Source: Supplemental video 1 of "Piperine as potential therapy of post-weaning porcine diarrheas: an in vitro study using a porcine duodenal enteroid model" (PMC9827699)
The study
The authors grow enteroids ("mini-guts") from duodenal crypts of weaned piglets and use them to test how piperine, an alkaloid from black pepper, affects processes linked to post-weaning diarrhea, including fluid secretion. In their swelling assay, the area of each 3D enteroid is measured as a readout of fluid secretion.

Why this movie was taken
It is the vehicle-treated condition of the swelling assay, listed first in the forskolin series. The other movies of that series show enteroids given 5 µM forskolin (an adenylate cyclase activator), alone or with piperine or chloride channel inhibitors. Here the 3D porcine duodenal enteroids sit in Matrigel in a 48-well plate and receive vehicle only. The image is a single greyscale field that looks like transmitted light; no fluorescent marker is described. Images were taken every 5 min on a Cytation 5 imaging reader; the printed clock runs from 0:00:00 to 3:00:00 (h:min:s). Scale bar 1000 µm.

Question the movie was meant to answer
Does the size or shape of the enteroids change over 3 h with vehicle alone, and if so, how?

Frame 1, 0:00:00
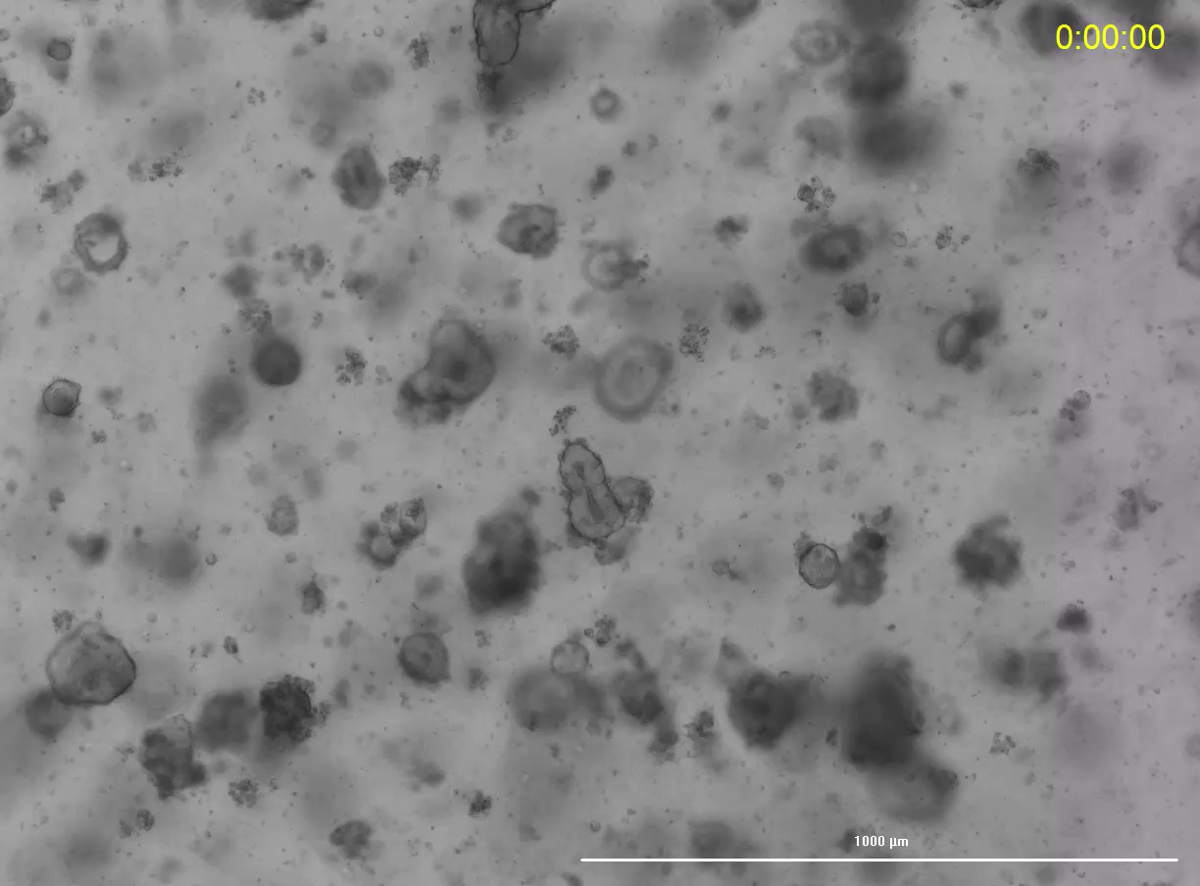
Each enteroid is a closed sac of duodenal epithelium grown from crypt cells, normally a mix of stem, progenitor and differentiated cells. In Matrigel the apical membrane usually faces the sealed lumen, so secreted fluid is trapped inside. Basolateral NKCC1 loads chloride into the cell, apical channels such as CFTR release it to the lumen, and sodium and water follow. Raising cAMP, as forskolin does, opens CFTR, and the lumen inflates within tens of minutes to hours in other enteroid work. With vehicle only, this well tests how much the sacs change through basal secretion, absorption and remodelling alone.

At time zero the population is mixed. Some enteroids are already cystic, including a small isolated ring-shaped sac about 50 µm across and larger sacs up to about 150 µm. These lumens show that fluid accumulated before filming, but not whether secretion is active now. A constricted, two-lobed enteroid near the centre has a sharp wall, but a dark streak runs along its lower lobe, so its lumen is not simply a clear space. Others are dense and lobed with little visible lumen, probably because they are folded, thick-walled or filled with shed cells, though some simply lie out of focus at other depths in the gel. The loose granular clusters between them are probably dead cells or fragments that never formed sealed epithelium.

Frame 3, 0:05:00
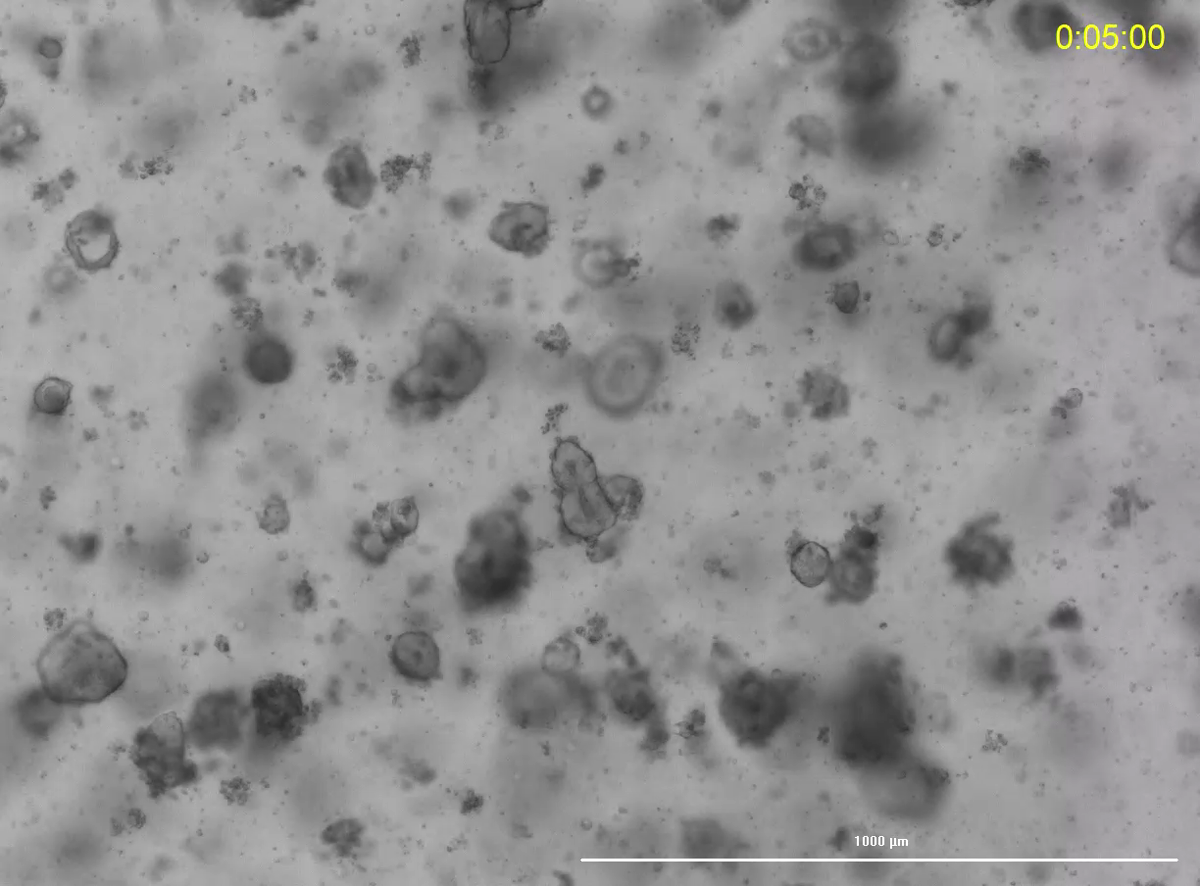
The enteroids hold their volume over the first five minutes, so basal secretion into the sealed lumens and fluid leaving them are either close to balance or both too slow to register yet. The largest thin-walled sac stays about 150 µm across, the two-lobed enteroid keeps both lobes and the constriction between them, and the dense, lobed bodies neither open a lumen nor collapse. The vehicle and the move to the reader have therefore caused no immediate osmotic swelling or shrinkage, and no sac ruptures visibly.

Enteroids, fragments and single cells all shift together by roughly 15 µm, so this is movement of the gel or stage, not cell migration; a slight focus change also sharpens some walls without enlarging them. Five minutes is short even for cAMP-driven swelling, so this interval mainly sets the baseline and cannot yet show whether slow basal secretion is present.

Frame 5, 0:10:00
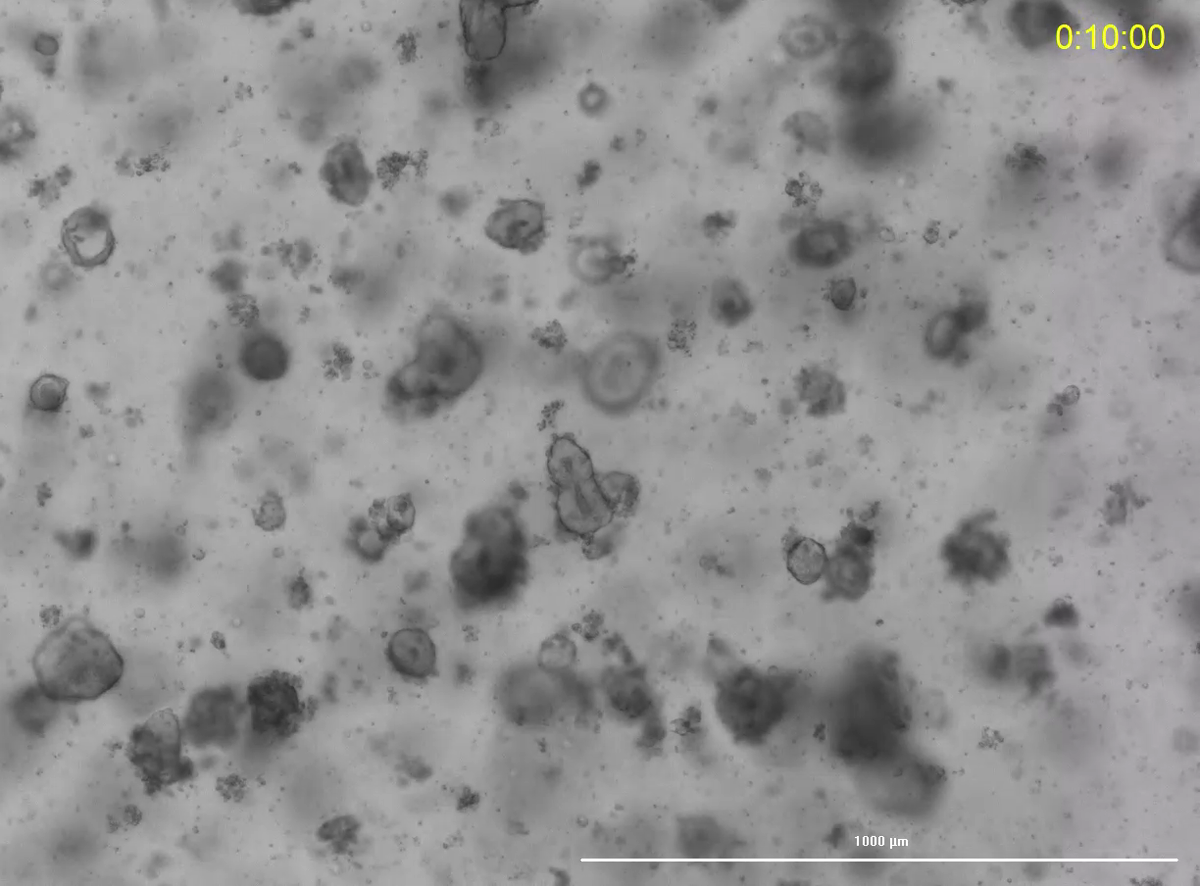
The enteroids still hold their size at ten minutes, so any net fluid movement into or out of the lumens remains too small to register. The largest thin-walled sac is still about 150 µm across, the two-lobed enteroid keeps its constriction, and the small sacs keep their wall outlines. The dense, lobed bodies open no new lumen, and no sac bursts or visibly sheds cells.

This limits basal secretion only loosely. A diameter change of about 4 µm, near what can be resolved here, would mean roughly 8% more volume in the largest sac, and about 20% in a 60 µm one. A slow imbalance between chloride-driven secretion and absorption could therefore still be hidden, and only a longer interval would reveal it.

Enteroids and debris again shift together, by about 10 µm, which fits continued settling of the gel or stage rather than cell migration.

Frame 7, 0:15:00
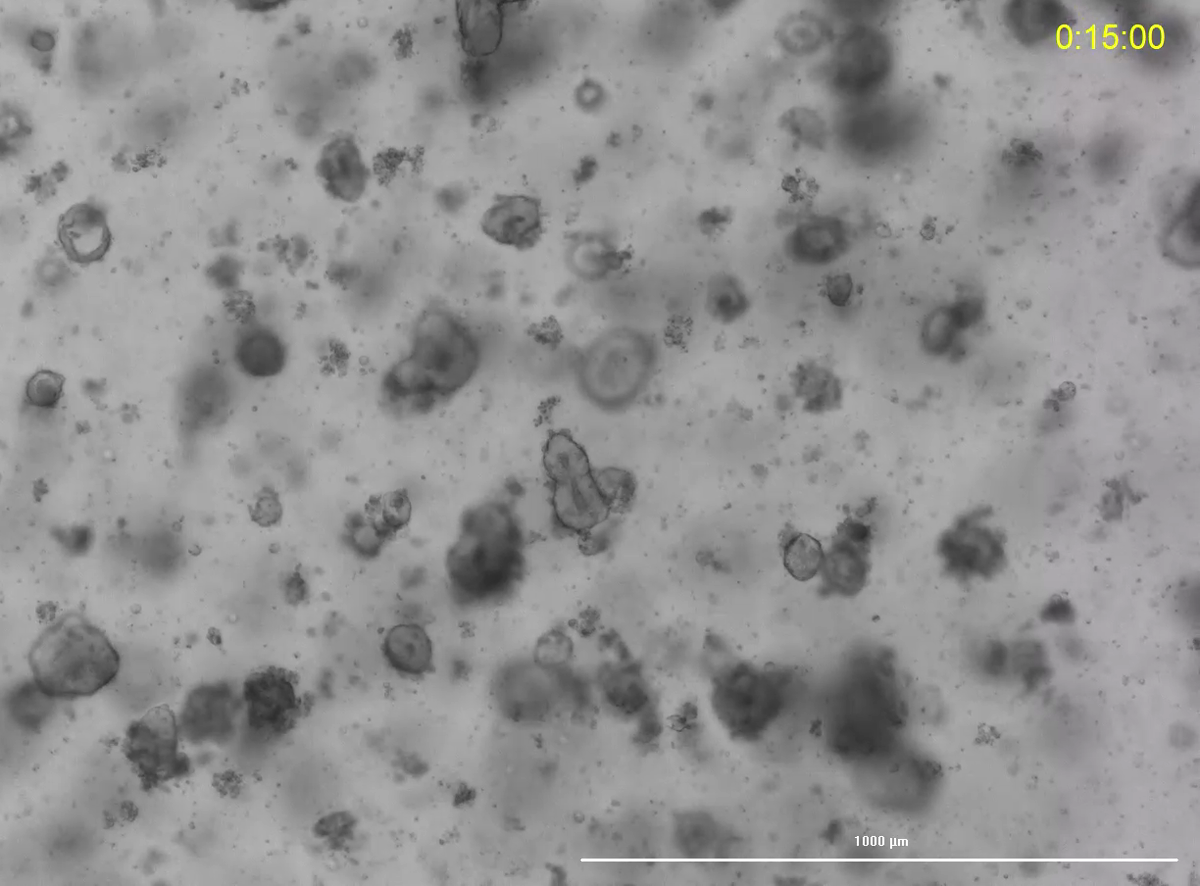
The enteroids again neither swell nor shrink, so fluid entering and leaving their lumens stays close to balance through fifteen minutes. The largest sac is still about 150 µm across, the ring-like sacs keep their wall and lumen proportions, and the dense bodies remain closed and lobed.

Shape gives a second clue, besides diameter. A sac filling under pressure tends to round up, smoothing corners and widening narrow necks. Here the two-lobed enteroid keeps its waist and the largest sac its slightly angular outline, so luminal pressure is probably not rising appreciably. Stiff gel or local differences in the epithelium could also hold these shapes, so this is supporting evidence, not proof that secretion is absent.

The epithelial walls show no visible break or sudden collapse, which fits sacs that remain sealed. The whole field moves by a further 8 µm or so, without cells or fragments changing place relative to one another.

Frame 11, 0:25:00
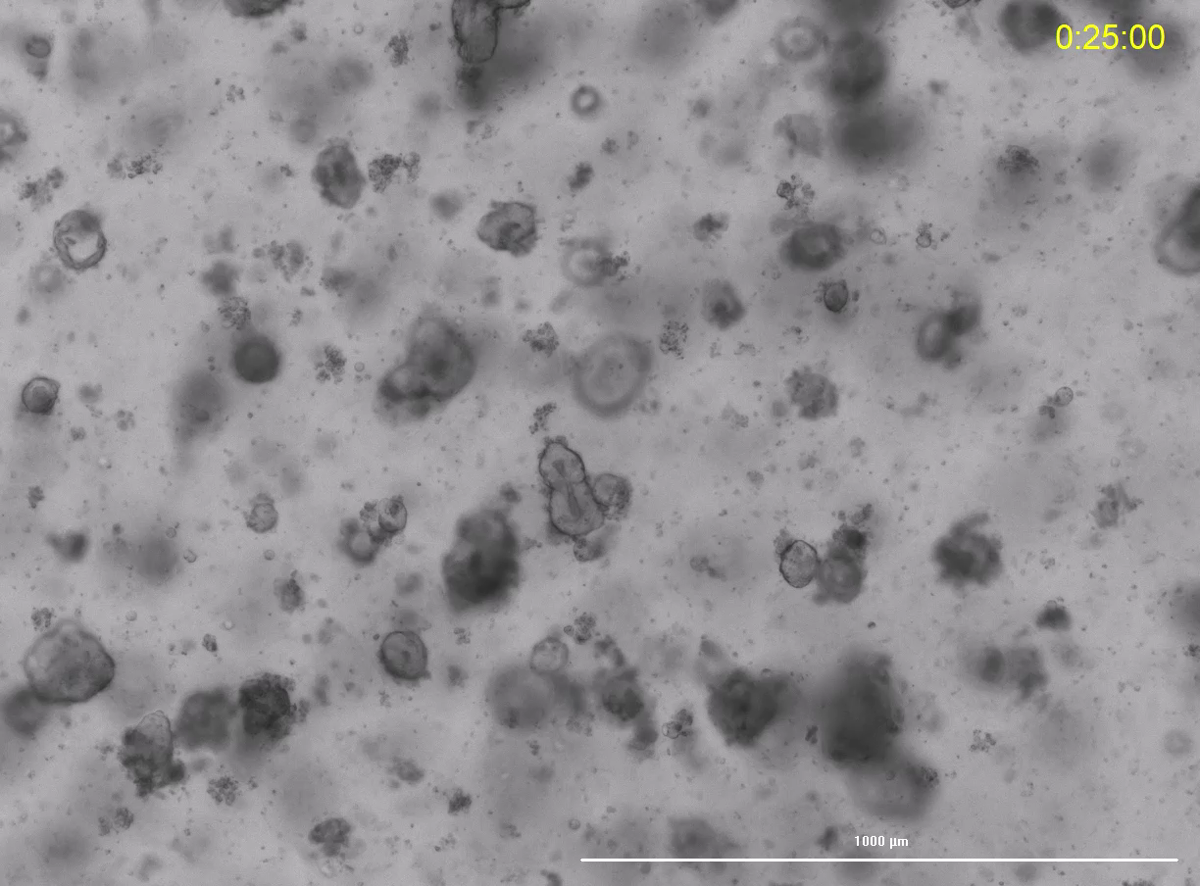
The enteroids still keep their volume to within a few micrometres of diameter at twenty-five minutes, so secretion into most lumens and fluid leaving them remain nearly balanced. The largest sac is still about 150 µm across and keeps its angular outline, and the two-lobed enteroid keeps its waist. The dense bodies stay closed and lobed, and no sac collapses or bursts.

The longer this lasts, the more it says about basal secretion. In other enteroid work, forskolin often produces measurable swelling within about half an hour, so most of these sacs are probably not under strong cAMP drive, with apical CFTR mostly closed or its output matched by absorption. Area alone cannot tell those two apart, and the slow drift in volume noted earlier could still be hidden.

The small isolated ring-shaped sac is the likeliest place for such a drift. Its core looks clearer, and the middle of its wall lies 1 to 2 µm farther from the centre than at 0:00, while its outer edge has moved by less than can be resolved. The start of slow filling and a sharper image would look alike at this stage. Enteroids and debris again shift together, by about 13 µm, now partly back the way they came.

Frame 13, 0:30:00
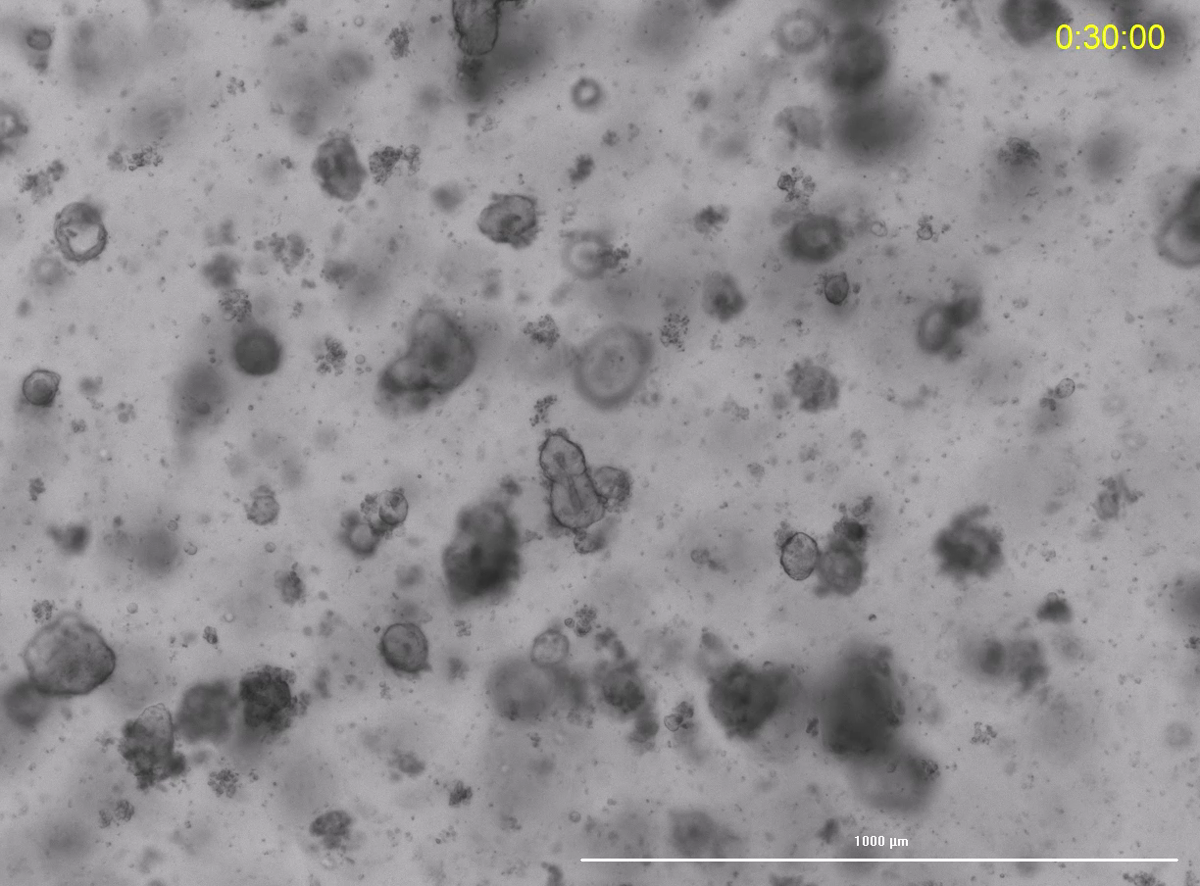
Most enteroids show no net filling or emptying at thirty minutes, so the basal balance between secretion and fluid loss still holds for them. The two-lobed enteroid keeps its waist, and no dense body opens a lumen. The largest sac is about 155 µm across, only a few micrometres more than at the start, and the small ring-shaped sac has widened by about 2 µm; both gains are close to what can be resolved.

The inside of the sacs adds a little. Both lobes of the two-lobed enteroid contain a narrow dark streak, and the rounded sac nearby has a small dark patch; these neither widen nor disperse. They could be shed cells and mucus held in the lumen, or a slit-like lumen between thick walls. If the streaks are slits, early secretion should widen them before the outer wall moves, so their constancy would also argue against filling of that enteroid.

Enteroids and debris shift together by about 12 µm, so the drift continues without cell migration.

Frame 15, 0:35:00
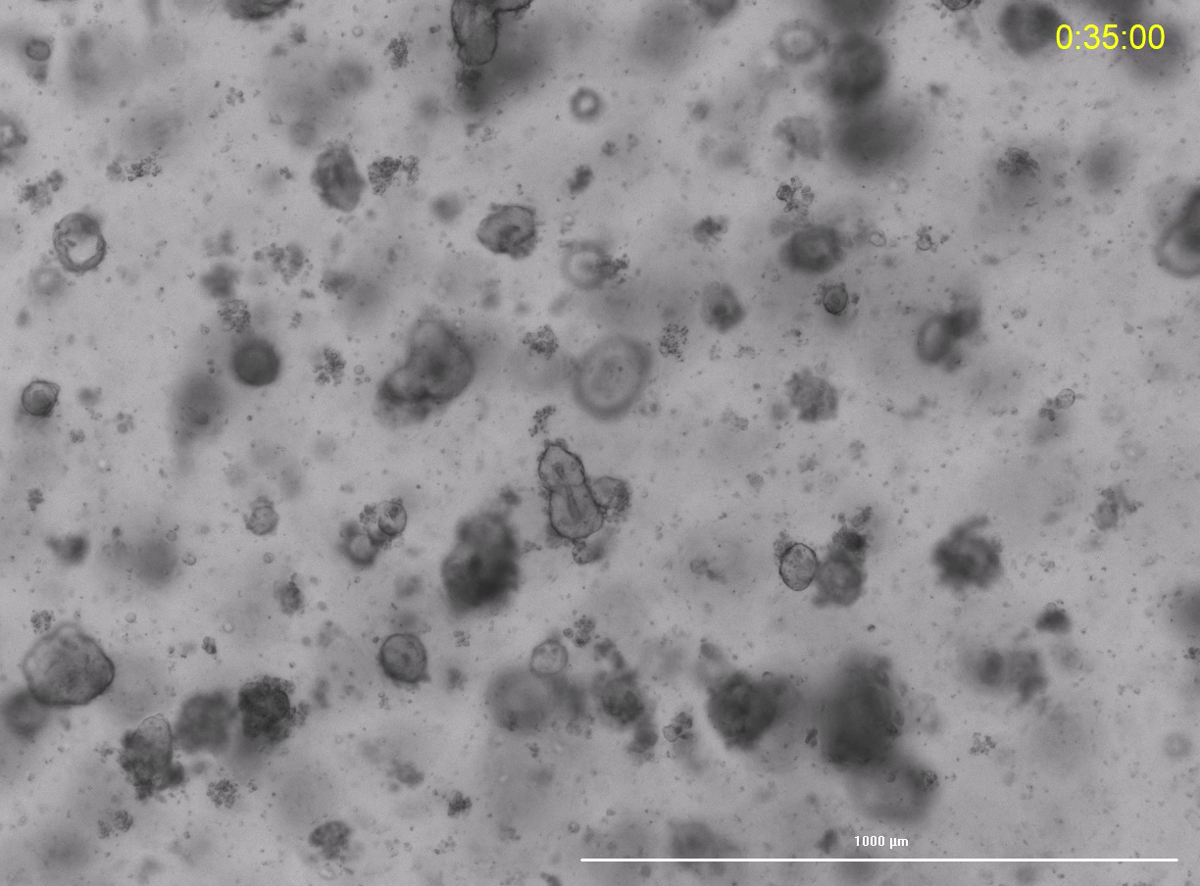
Most enteroids still neither fill nor empty at thirty-five minutes, so the basal balance between secretion and fluid loss continues in them. The smaller rounded sacs keep their outlines, the dense bodies remain closed, and the largest sac stays near 155 µm and angular. The dark streaks in the two-lobed enteroid and the patch in the rounded sac nearby also persist without clearly widening. The small ring-shaped sac may be an exception: it is now about 54 µm across against 50 µm at the start, with a paler core, as a sac slowly gaining fluid would be.

The two-lobed enteroid may be a weaker pressure gauge than I suggested. A faint line seems to cross its waist, so a layer of epithelium may separate the lobes, as it would if two enteroids lay pressed together or had only partly fused. Such a partition could hold the waist narrow even if each lumen gained some fluid; a fold in the wall could look the same. The unchanged outer outline is therefore the better evidence against filling there.

Enteroids and fragments again move together, by about 17 µm, back along the way they had come, which fits stage repositioning better than settling of the gel.

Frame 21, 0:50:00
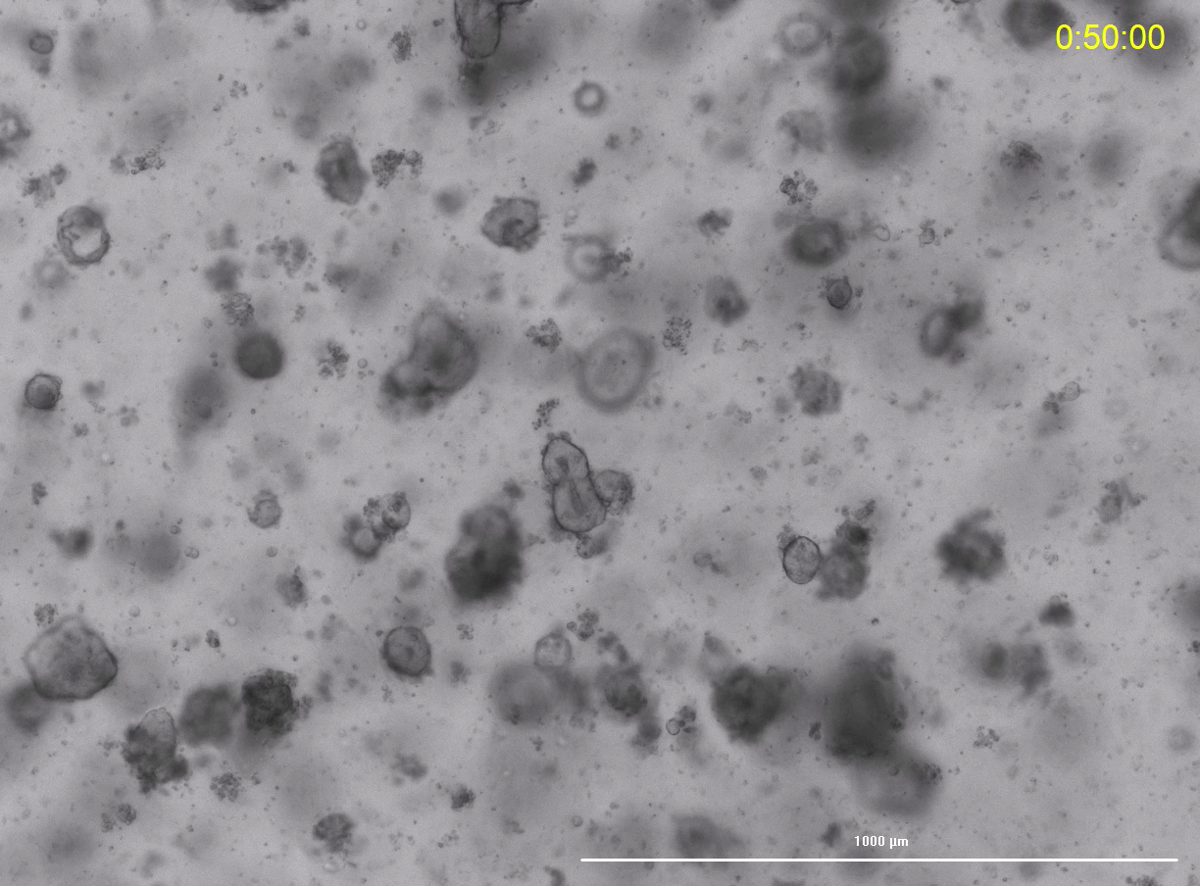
Most enteroids still neither fill nor empty at fifty minutes, so their basal balance between secretion and fluid loss has now outlasted the half hour in which forskolin often swells enteroids in other work. The thin-walled oval sac pressed against a dense neighbour is a useful gauge because its outline is sharp: it stays about 65 by 80 µm and oval. The streaks in the two-lobed enteroid do not widen, and the dense bodies stay closed. Sustained strong CFTR-driven filling of the whole population therefore looks unlikely, although slow secretion matched by absorption or leak remains possible.

The small ring-shaped sac departs from this. It has widened from about 50 to 55 µm across since the start, its wall has moved outward all round, and its core is paler, which fits slow net secretion into one lumen. The largest sac has gained about 5 µm in width, all on one flank, so that part of its wall may be bulging.

The line across the two-lobed enteroid's waist persists, which favours a real partition or fold over a passing focus effect. The shared movement keeps stepping back and forth, so stage repositioning explains it better than gel settling.

